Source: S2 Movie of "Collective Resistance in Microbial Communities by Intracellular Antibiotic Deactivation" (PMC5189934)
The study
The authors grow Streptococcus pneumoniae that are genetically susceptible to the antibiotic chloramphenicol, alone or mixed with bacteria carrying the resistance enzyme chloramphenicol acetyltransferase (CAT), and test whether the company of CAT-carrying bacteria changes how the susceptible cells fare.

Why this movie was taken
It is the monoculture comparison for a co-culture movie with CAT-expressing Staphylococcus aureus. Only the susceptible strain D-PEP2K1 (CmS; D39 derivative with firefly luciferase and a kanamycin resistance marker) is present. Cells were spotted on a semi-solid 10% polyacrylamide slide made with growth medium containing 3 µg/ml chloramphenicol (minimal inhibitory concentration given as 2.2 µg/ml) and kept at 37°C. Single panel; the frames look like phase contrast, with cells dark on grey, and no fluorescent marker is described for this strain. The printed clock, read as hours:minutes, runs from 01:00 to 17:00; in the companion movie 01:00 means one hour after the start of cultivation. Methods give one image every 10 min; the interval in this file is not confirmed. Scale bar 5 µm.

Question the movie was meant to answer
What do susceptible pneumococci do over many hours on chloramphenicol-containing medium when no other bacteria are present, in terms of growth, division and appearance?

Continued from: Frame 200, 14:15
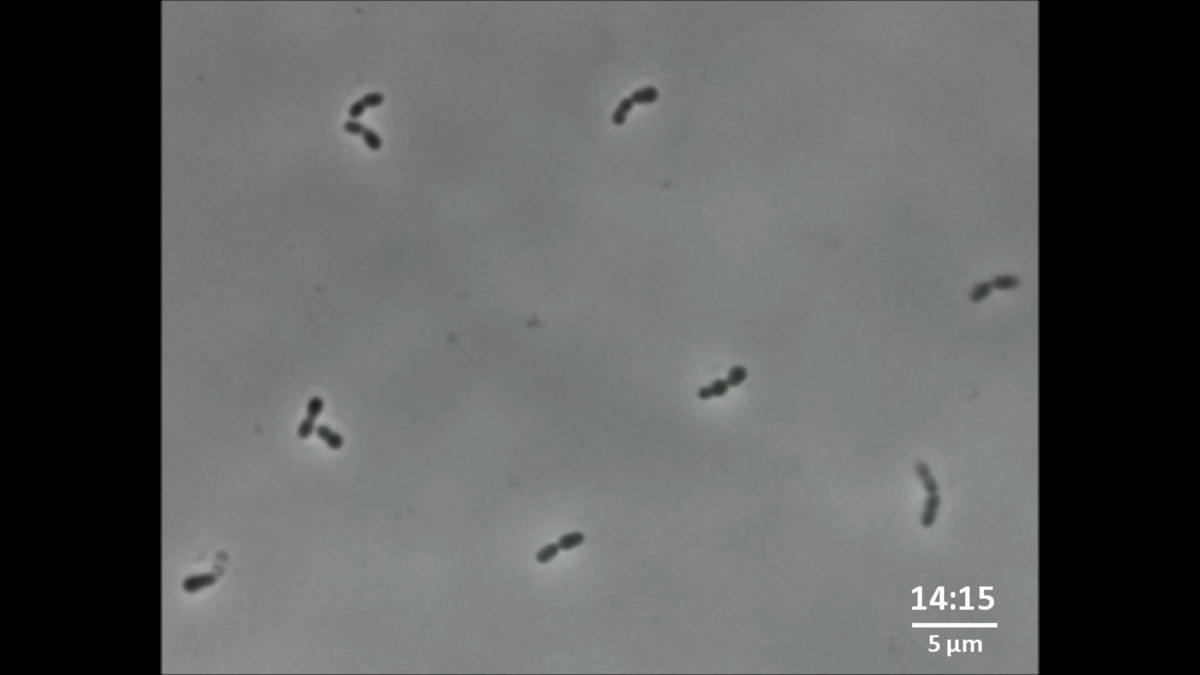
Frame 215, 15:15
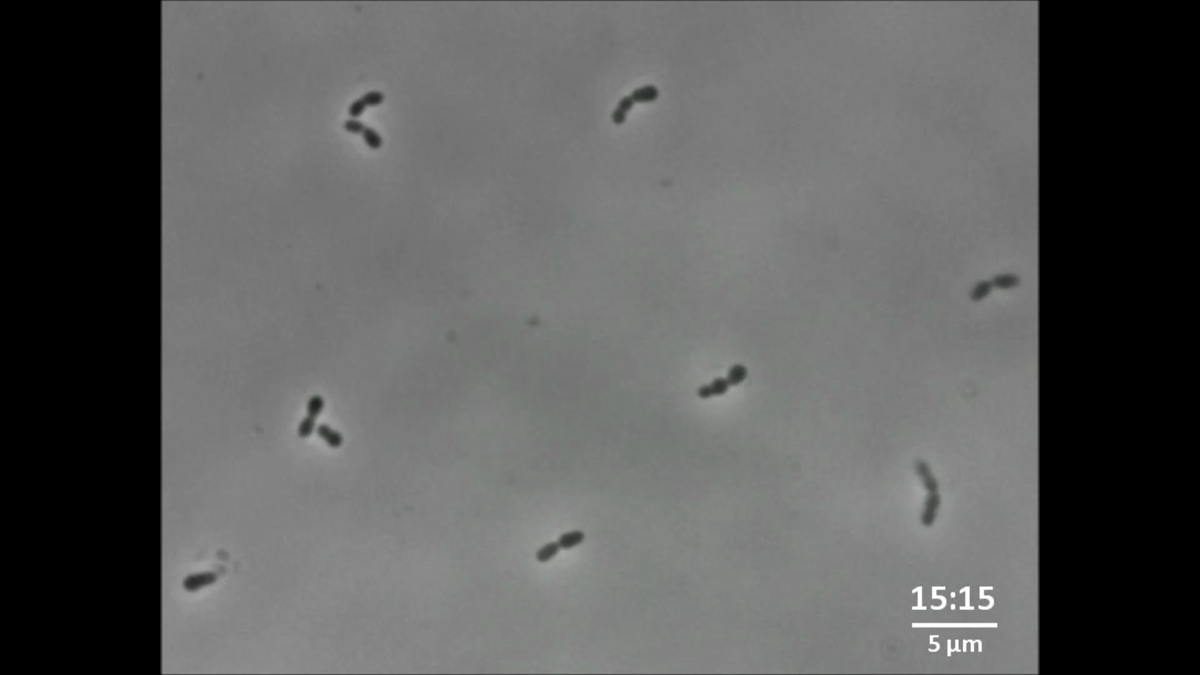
The lysed pneumococcus fades slowly but has not dissolved. Beside its dark sister, two faint lobe-shaped remnants still mark the two halves of the dividing cell, paler than at 14:15, and a fainter fragment lies to one side from 14:45. The cell's residue is therefore persisting and loosening, which fits a wall partly cut by LytA, an amidase that detaches the peptide stems from the glycan strands. It would also fit a torn envelope whose remaining contents leak away, and the frames cannot separate the two.

The sister keeps its darkness and outline, so any LytA released has still not visibly lysed it. In other work, added LytA does not lyse growing pneumococci but does lyse them in stationary phase (PMC6456293); which state these long-arrested cells resemble is unknown.

The upper cell of the pair nearest the scale bar keeps the smaller size and paler look it acquired at about 12:45. An early membrane failure that has not yet led to lysis would explain this. The free arm of the three-lobed group, which contracted at about 09:00, shrinks by a further 7% or so near 15:00. No other cell lyses, so lysis remains a single-cell event so far, while loss of volume is much more common.

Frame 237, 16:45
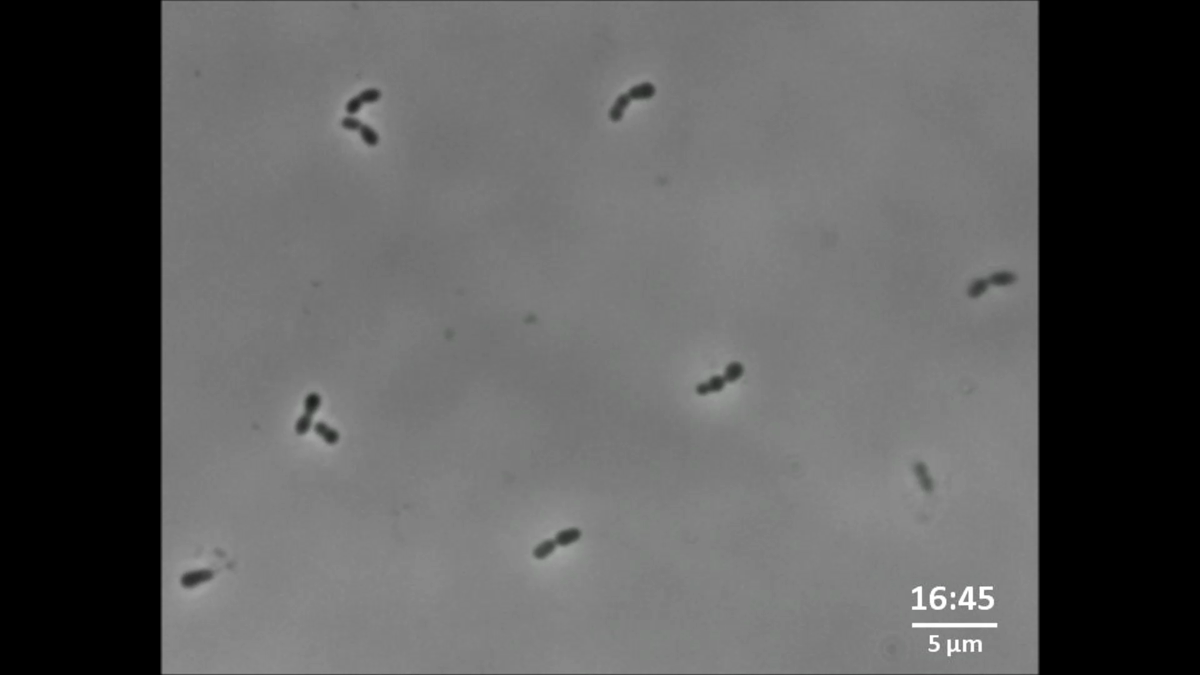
A second pneumococcus has lysed, so late lysis is no longer a single-cell event. In the pair nearest the scale bar, the lower cell contracts by nearly a fifth between 15:15 and 15:30 while still fairly dark, is paler by 15:45, a ghost by 16:00 and almost gone by 16:45. As in the first lysis, contraction comes before the cytoplasm is lost, but here the whole sequence takes under an hour. The residual outline then fades more slowly, as expected if LytA goes on digesting the emptied wall.

Its upper sister, which had contracted about three hours earlier, does not burst, but from 16:00 it grows paler and loses roughly another fifth of its area. This is probably progressive leakage, perhaps helped by the loss of its partner. Contraction therefore does not set a fixed delay to lysis: one cell lyses within half an hour and its sister has not after four.

At the other lysed cell, one of the two faint remnants moves away from the dark sister. The two lysed cells lie about 40 µm apart with unlysed groups between them, which favours independent failures over spreading autolysin. No cell grows: chloramphenicol holds the population static while single cells lose turgor and, in two cases so far, burst or dissolve.

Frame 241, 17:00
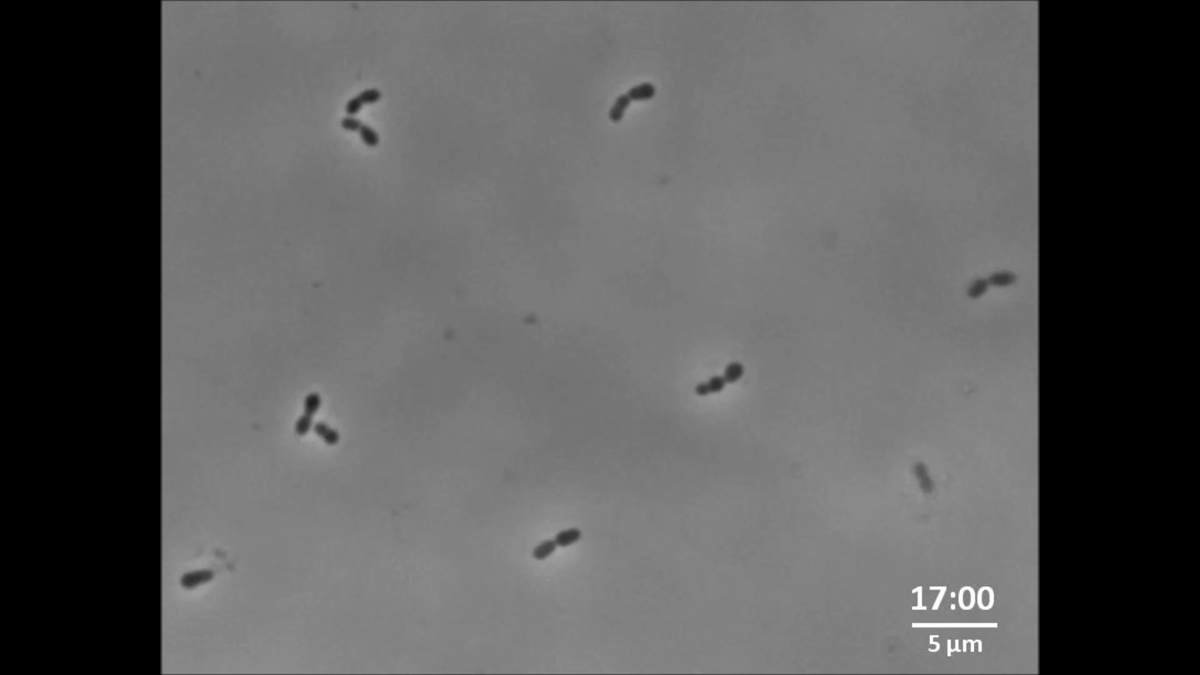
The pneumococci end the movie still arrested, with no new growth, division or lysis in these last 15 minutes. The second lysed cell, beside the scale bar, is now barely a smudge, consistent with its emptied wall still being dissolved, though focus may contribute. Its sister keeps an outline but is now clearly smaller and paler than an hour ago, so it has probably been leaking.

Over 16 hours, these susceptible cells grew by less than half a doubling: the pairs lengthened by about 20% by 02:30 and by 20–30% by 04:30, broadened in places, advanced septa already under way, and two groups hinged apart. Growth then ceased for more than 12 hours. From about 06:30 onward, roughly ten of the sixteen cell bodies contracted by 7–20%, mostly in single abrupt steps hours apart, and two of these later lysed. Chloramphenicol, with no CAT to acetylate it, probably kept translation too low for growth throughout. The drug first arrests growth here, and the arrest then seems to give way to slow, unsynchronised failure of single cells, though contraction only suggests death. No cell founded a microcolony, how many dark cells could still regrow remains unknown, and there is no drug-free control.

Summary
Chloramphenicol binds the 50S ribosomal subunit and blocks protein synthesis. These pneumococci lack CAT and have no CAT-carrying neighbours, so the drug probably stayed active throughout. At 01:00 there are eight small groups, some already dividing. By 02:30 the measurable pairs are roughly 15–25% longer, several notches have deepened, and two chains have hinged at their junctions. Growth then slows smoothly and ends at about 04:30, with pairs 20–30% longer and some cells broader, still less than half a doubling. Existing wall and division enzymes, plus residual translation, probably drove this run-down, and hydrolases probably loosened the shared septa. From about 06:30, single cells contract by 7–20%, mostly within 15–30 minutes, while their sisters usually do not; about ten of sixteen cell bodies do so by 15:30. Loss of turgor through membrane failure is the likely reading, though nothing here reports it directly. Two contracted cells then lyse: one contracts at 12:15, pales by 13:15 and is a ghost by about 14:00; the other contracts at 15:30, pales by 15:45 and is a ghost by 16:00. LytA is a plausible cause, but it was not identified. At 17:00 the other cells keep their outlines, although the second lysed cell's sister has shrunk further and is pale.

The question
Alone on chloramphenicol, susceptible pneumococci elongate and broaden somewhat, advance some septa already under way, then stop. None forms a microcolony. Most stay dark to the end, but many lose volume in sudden steps, and two lyse late. For growth, division and appearance the movie answers clearly: compare 01:00 with 04:30 for the run-down of growth, 04:30 with 06:15 for arrest, 08:45 with 09:00 for a contraction, and 12:00 with 17:00 for the two lyses. It answers only partly on cause and fate. In the companion movie with CAT-expressing S. aureus, the same strain is also arrested for hours and one group resumes growth at about 07:00, so this kind of slide supports growth and arrested cells can recover at that age. That makes a simple slide limit unlikely here, though S. aureus could help in other ways and no drug-free control is shown. Whether cells arrested longer, or contracted, could recover is unknown. The field is also too small for reliable lysis rates.

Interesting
1. Growth and septation run down together and stall partway, and some cells broaden as they stop: the rounder central cell goes from about 0.74 to 0.93 µm wide. Division machinery may run out of replacement protein while wall synthesis continues less tightly placed. The widening is fairly certain; the cause is a guess. Imaging FtsZ and labelling new wall with fluorescent D-amino acids would test it.

2. Cells contract singly and abruptly, and both lysed cells contracted first. In E. coli, sudden shrinkage accompanies membrane permeabilization (PMC5509375), so each step may time a cell's failure. The steps are clear, their meaning less so. A membrane-integrity dye and a membrane-potential dye during the movie, then washing out the drug at intervals, would test whether contracted cells are dead.

3. Contraction does not lead to lysis on a fixed schedule: one cell lyses within half an hour, while its sister has not after four, and in both lysed pairs one sister survives as an outline. A sealed septum could separate their fates, and how far LytA is released onto the wall may differ between cells. This rests on two cases. A lytA mutant and added purified LytA would test it, and spxB mutants or added catalase would test hydrogen peroxide as the source of the damage.

